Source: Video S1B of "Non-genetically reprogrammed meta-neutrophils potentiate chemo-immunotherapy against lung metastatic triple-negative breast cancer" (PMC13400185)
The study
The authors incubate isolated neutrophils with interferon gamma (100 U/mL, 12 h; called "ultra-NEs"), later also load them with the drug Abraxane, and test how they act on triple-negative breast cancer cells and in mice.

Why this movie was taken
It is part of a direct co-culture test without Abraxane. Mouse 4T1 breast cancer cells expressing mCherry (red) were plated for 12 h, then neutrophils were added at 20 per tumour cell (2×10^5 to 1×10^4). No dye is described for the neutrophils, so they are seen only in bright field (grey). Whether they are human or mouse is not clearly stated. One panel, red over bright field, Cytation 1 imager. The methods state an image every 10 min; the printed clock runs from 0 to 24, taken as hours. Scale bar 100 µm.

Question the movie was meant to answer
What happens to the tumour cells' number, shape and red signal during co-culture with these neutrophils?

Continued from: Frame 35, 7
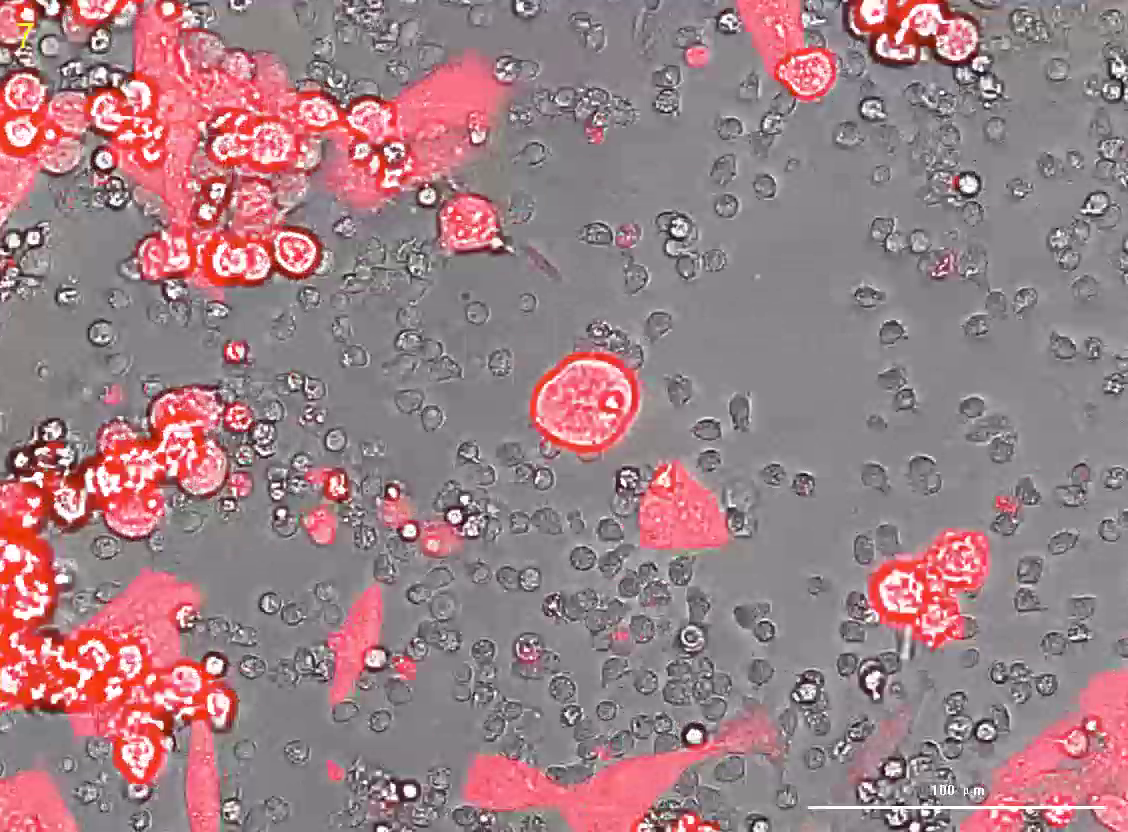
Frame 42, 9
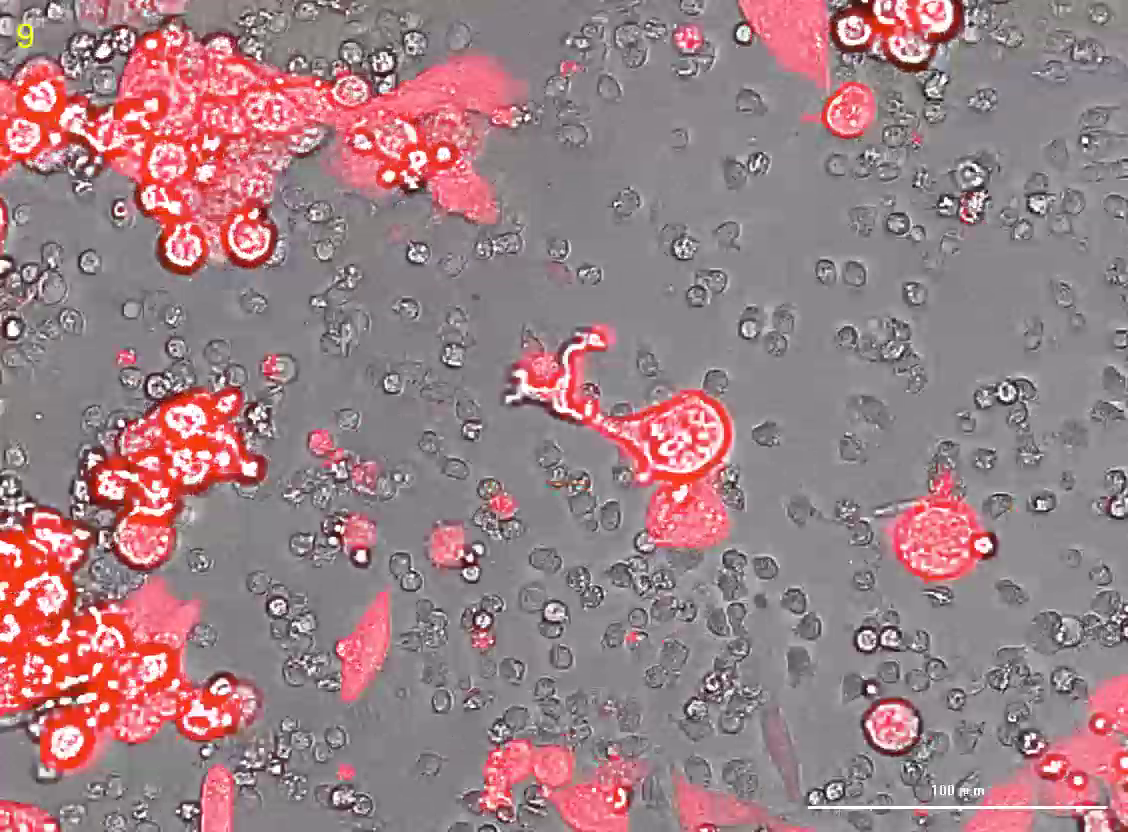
The tumour cells are passing through unstable division-like states, and one apparently failed to divide. The three bodies near the right side draw together, first into two and then into one 30 µm sphere that holds its shape and mCherry and begins to look flatter. They were therefore neither separate daughters nor apoptotic fragments, as I had considered. Regressed cleavage is likely and could leave a multinucleate cell, though reversible cortical blebbing also fits.

The large central sphere stays round for most of the interval, then quickly throws out lobes and ends as a sphere pulling a beaded, branched mCherry strand. This could be abnormal mitotic exit or early death; it shows no wholesale leakage, and no respread daughters. In the same last step it comes to rest against its former partner, the lower spread cell, which is still flat.

At the bottom, the left end of the long spread cell rounds up, then becomes two lobes, possibly a division. The rounded arm of the upper island spreads again, so its retraction was reversible. Neutrophils remain scattered, with no swarm around these cells.

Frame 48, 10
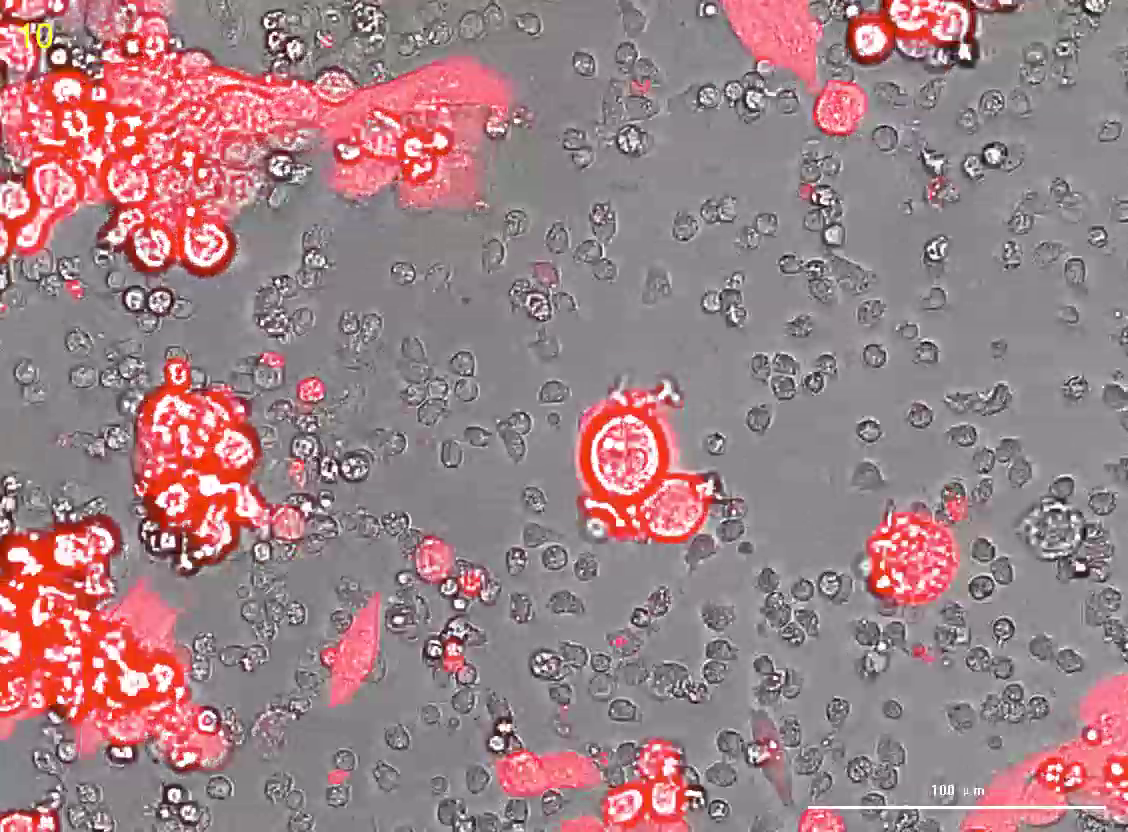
The co-culture now shows its clearest tumour-cell death so far, by probable membrane rupture. The isolated round cell near the lower right, about 19 µm wide, keeps its mCherry for most of the interval. Within about one imaging step it is gone, and a similar-sized granular ghost without mCherry appears about 25 µm away, then drifts a further 55 µm in the next step. Sudden loss of soluble mCherry fits lysis, by necrosis or late in apoptosis, though the drift makes identity probable rather than certain. No neutrophil swarm precedes it.

The central cell instead reverses its disruption: lobes first spread along its body, then it draws most of its beaded strand in and becomes a smooth 30 µm sphere that keeps its mCherry. This weakens early death as an explanation and favours reversible cortical blebbing. The flat neighbour beneath it also pulls in its edges and rounds to about 20 µm, pressed against the sphere, so the pair are probably two separate cells and not daughters.

The right-hand cell flattens into an angular shape, supporting recovery, but then re-rounds and roughens, so its adhesion is unstable. The middle-left cluster compacts into a dense mound, probably as contractility outcompetes matrix adhesion.

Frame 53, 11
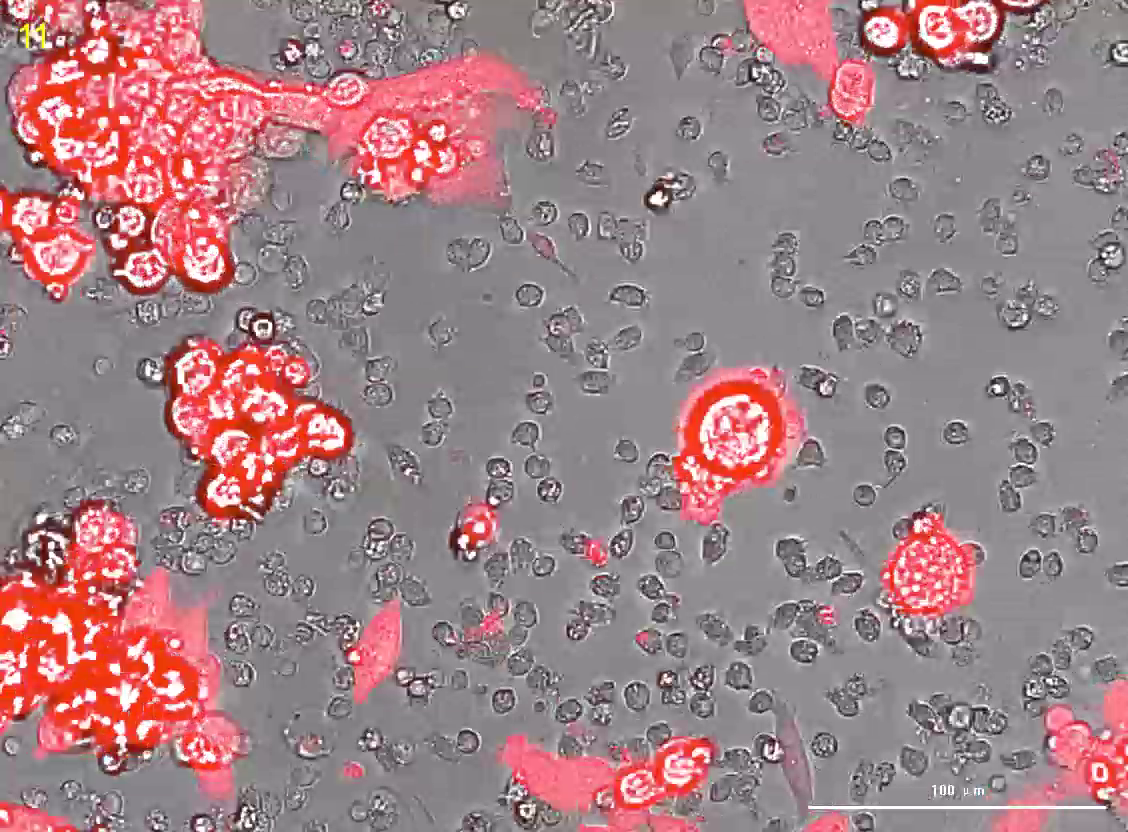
The tumour cells keep failing to settle as either daughters or corpses, and the central sphere now closes over the neighbour that rounded against it. That neighbour, about 20 µm wide, crumples into lobes and within about two imaging steps loses its separate outline, leaving a granular mCherry tail and a thin rim around the 30 µm sphere. Flattening or blebbing of the neighbour beneath and around the sphere fits best; death of the neighbour, or one cell engulfing the other, cannot be excluded. The mCherry shows no wholesale loss, so neither cell has simply ruptured.

The right-hand cell turns briefly angular, then rounds again with neutrophils at its edge. The ghost beside it is gone within one step, and a similar granular body later shows at the field's edge, as expected of an unattached, drifting corpse.

The middle-left mound loosens into distinct, mCherry-filled round cells, so its compaction was not fragmentation. By contrast, the small dim cell drifts with refractile cells attached and separates from a small mCherry fragment, favouring weak adhesion or slow death.

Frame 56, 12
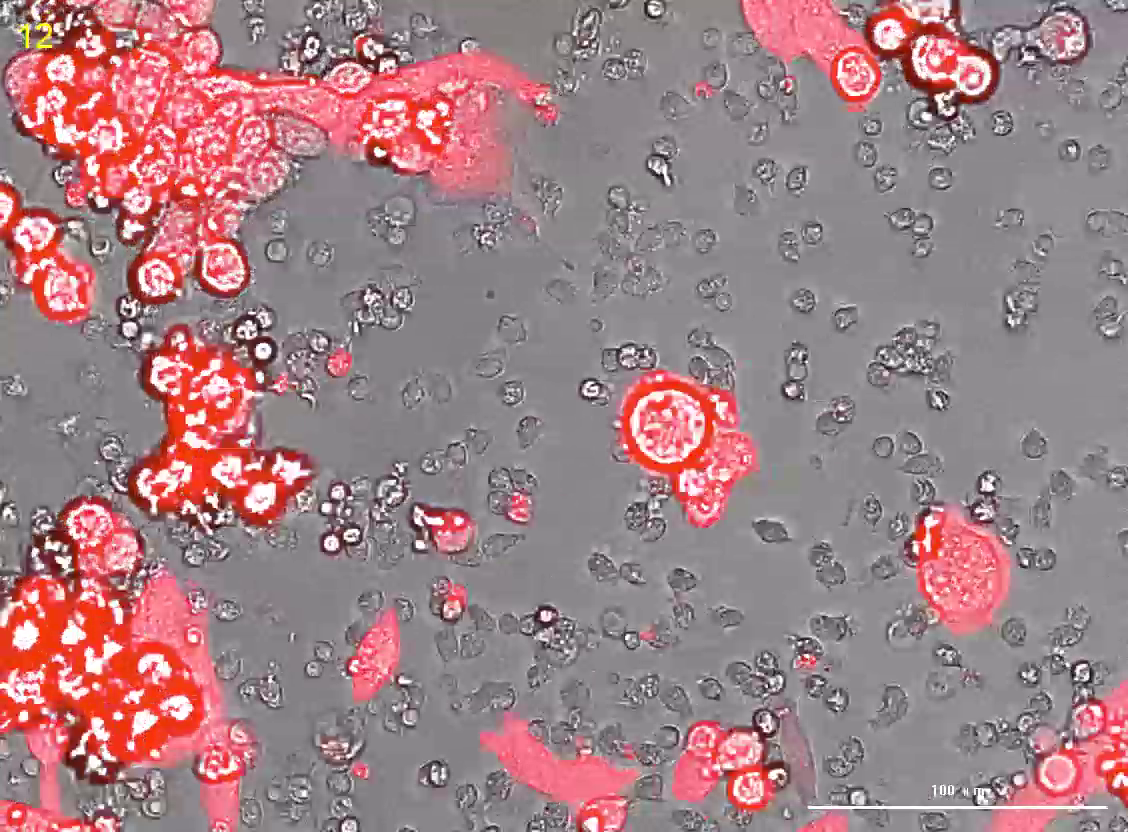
The tumour cells keep rearranging by gaining and losing adhesion, with no visible rupture among the cells already in view. The middle-left mound stretches first, then narrows into two lobes joined by a waist, probably because cell-cell junctions hold while groups pull in different directions. Two mCherry-positive bodies about 8 µm wide separate from its side early on. They could be shed fragments, or neutrophils that took up tumour material, since they are neutrophil-sized.

The right-hand cell flattens again, becoming angular and then broadening to about 30 by 40 µm despite refractile, neutrophil-sized bodies gathering at its edge, so its last rounding was reversible. The central sphere shifts about 20 µm and loses its rim, while its tail, probably the neighbour it had covered, swells into a lobed body. Persistent mCherry and repeated reshaping favour blebbing or partial adhesion over lysis.

At the bottom, one of the paired lobes appears to flatten and separate from the long cell, modestly supporting division. The small dim cell briefly flattens, then rounds with refractile cells attached; this weakens my slow-death reading.

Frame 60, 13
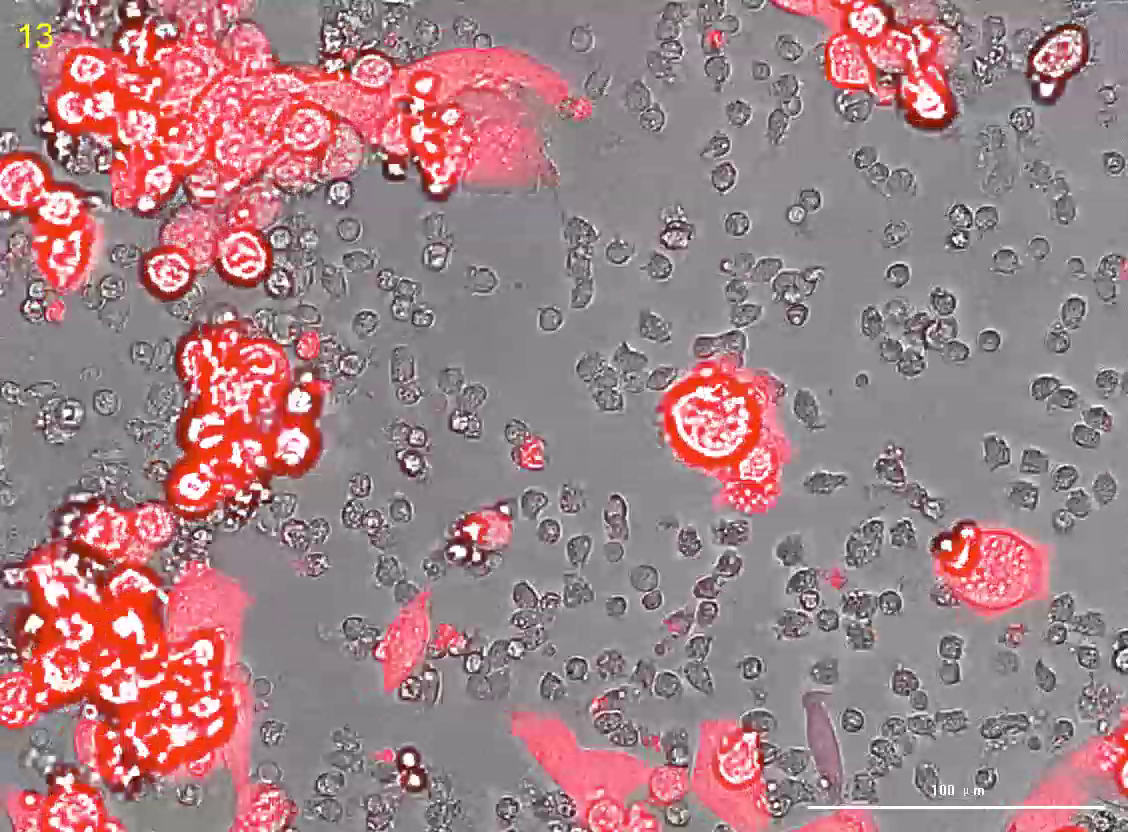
The middle-left tumour cluster pulls itself back together, so its waist was a passing shape rather than the start of a split. Its tapered side arm first shortens into two rounded, mCherry-filled bodies, then folds against the upper lobe and closes the notch. Contractile tension acting through retained cell-cell junctions probably drives this. The pair could be a division, but may be two cells that were already there. The cluster's lower end and the lower-left island also draw almost into contact.

At the bottom, the lumpy group near the dim spindle opens within one or two imaging steps into a flat, triangular cell carrying a rounded one, so the matrix still supports spreading. The right-hand cell stays flat and mCherry-filled while a refractile clump on its edge grows to several neutrophil-sized bodies, probably neutrophils piling onto it.

The central sphere keeps its mCherry while its lobed tail flattens against it, consistent with partial re-adhesion. Its apparent displacement matches a field-wide shift, so it is not migration. Neutrophils touch many of these cells, yet none visibly ruptures.

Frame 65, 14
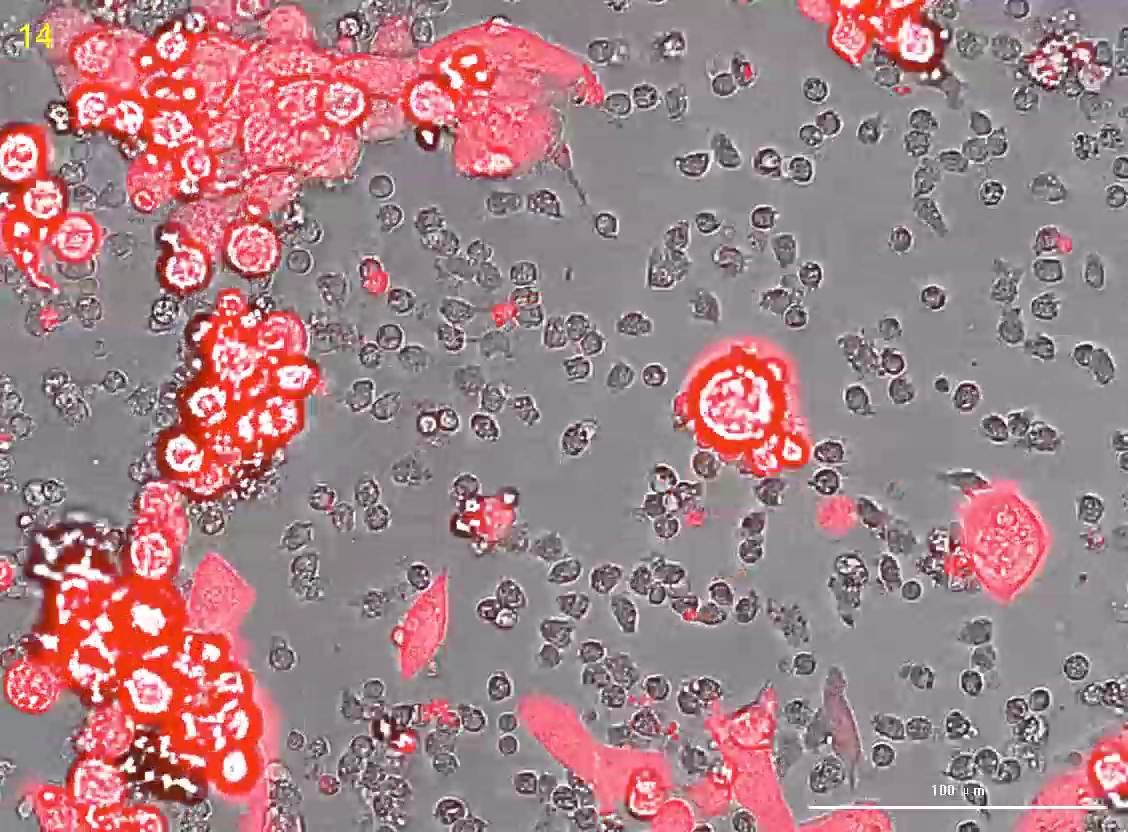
Neutrophils gather on one living tumour cell and come away around a piece of mCherry, the first sign here that they may be removing tumour material. The refractile clump on the right-hand cell stays for most of the interval, then in the last step detaches as granular, neutrophil-sized cells grouped around an mCherry fragment roughly 5 to 8 µm wide. The cell itself stays flat and mCherry-filled. In other work, neutrophils take membrane fragments from breast cancer cells (trogocytosis), mainly antibody-coated ones [PMC12025517]; a shed bleb or debris already there fits equally well.

The central sphere's satellite, probably what remains of the neighbour, first swings around it, then a smooth mCherry body about 13 µm wide appears nearby as the satellite's paler lobe vanishes. A pinched-off fragment fits better than rupture, since the body keeps its mCherry; a drifting neighbour is possible. At the bottom, the round passenger turns angular and flatter, so it was not dying.

Round cells now link the middle-left cluster to the lower-left island. Refractile clumps lacking mCherry enlarge along that island, gradually at its top and abruptly at its base. They could be aggregated neutrophils or lysed tumour cells; their lobes alone cannot decide.

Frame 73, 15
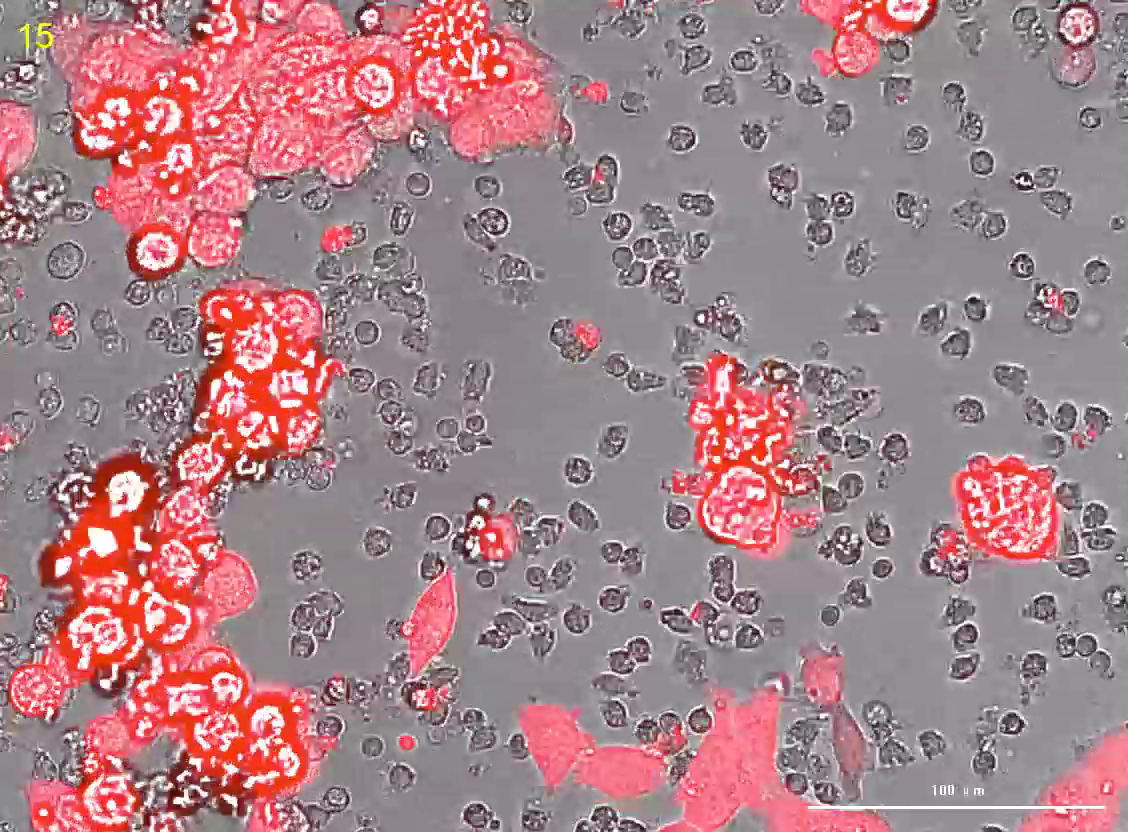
Both large isolated tumour cells lose their stable shape, and the central one now looks the more likely to be dying. Its satellite breaks first into mCherry-positive beads, beside which neutrophils and granular debris accumulate. The main sphere stays smooth, about 30 µm wide, then within an imaging step or two becomes a blebbing mass and finally puts out a smooth lobe. Apoptosis fits, but this cell has recovered from similar blebbing, and it keeps its mCherry. The neutrophils may be clearing debris or injuring the cell; their gathering precedes the main disruption here, which does not prove cause.

The right-hand cell rounds abruptly, splits into spheres and a beaded part, then draws back into one body about 35 µm wide. This repeats its earlier pattern, favouring another regressed cleavage or reversible blebbing.

The upper island's arm retracts late into a granular mound. At the bottom, the passenger re-rounds and leaves its spread neighbour, so its flattening was temporary. The lower-left island's upper refractile clump shrinks, favouring a loose aggregate over a lysed cell.

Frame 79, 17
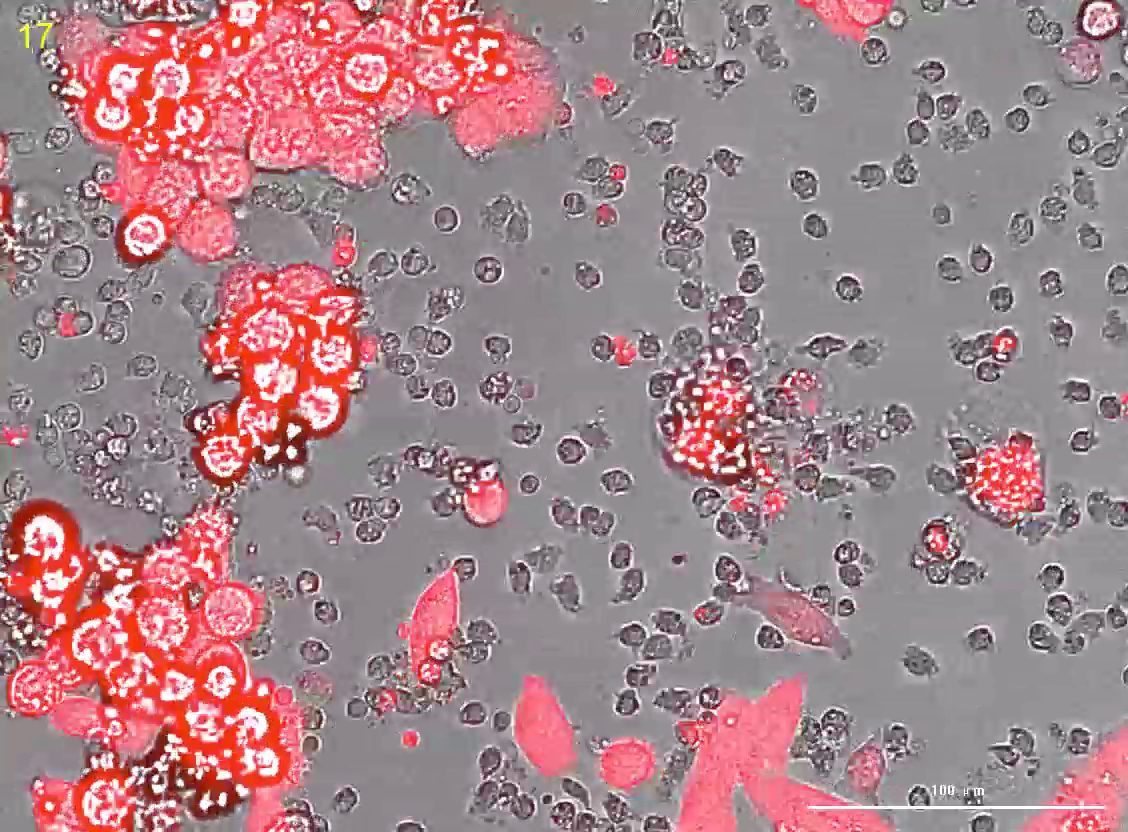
Both large isolated tumour cells now probably die, about two imaging steps apart, after hours of reversible blebbing. The right-hand cell first swells into a smooth-edged sphere, then within one step turns granular and smaller. A pale balloon with almost no mCherry appears against it and persists as the body shrinks to about 25 µm; since the body keeps its mCherry, a ballooning bleb on an apoptotic-like cell fits better than full rupture. The central cell resolves into smooth, mCherry-filled spheres, then collapses within a step into a dimmer, granular mass.

Neutrophils and debris crowd the central cell. Around the right-hand one they are sparser, except for the compact rosette of neutrophils that still holds its mCherry fragment just beside it. Neutrophil injury is possible, as is death after failed division.

Other cells fare better. The bottom passenger rounds up, then spreads gradually into a 45 µm spindle, while its former dim neighbour shortens. The link between the middle-left cluster and lower-left island breaks late, probably under contractile tension.

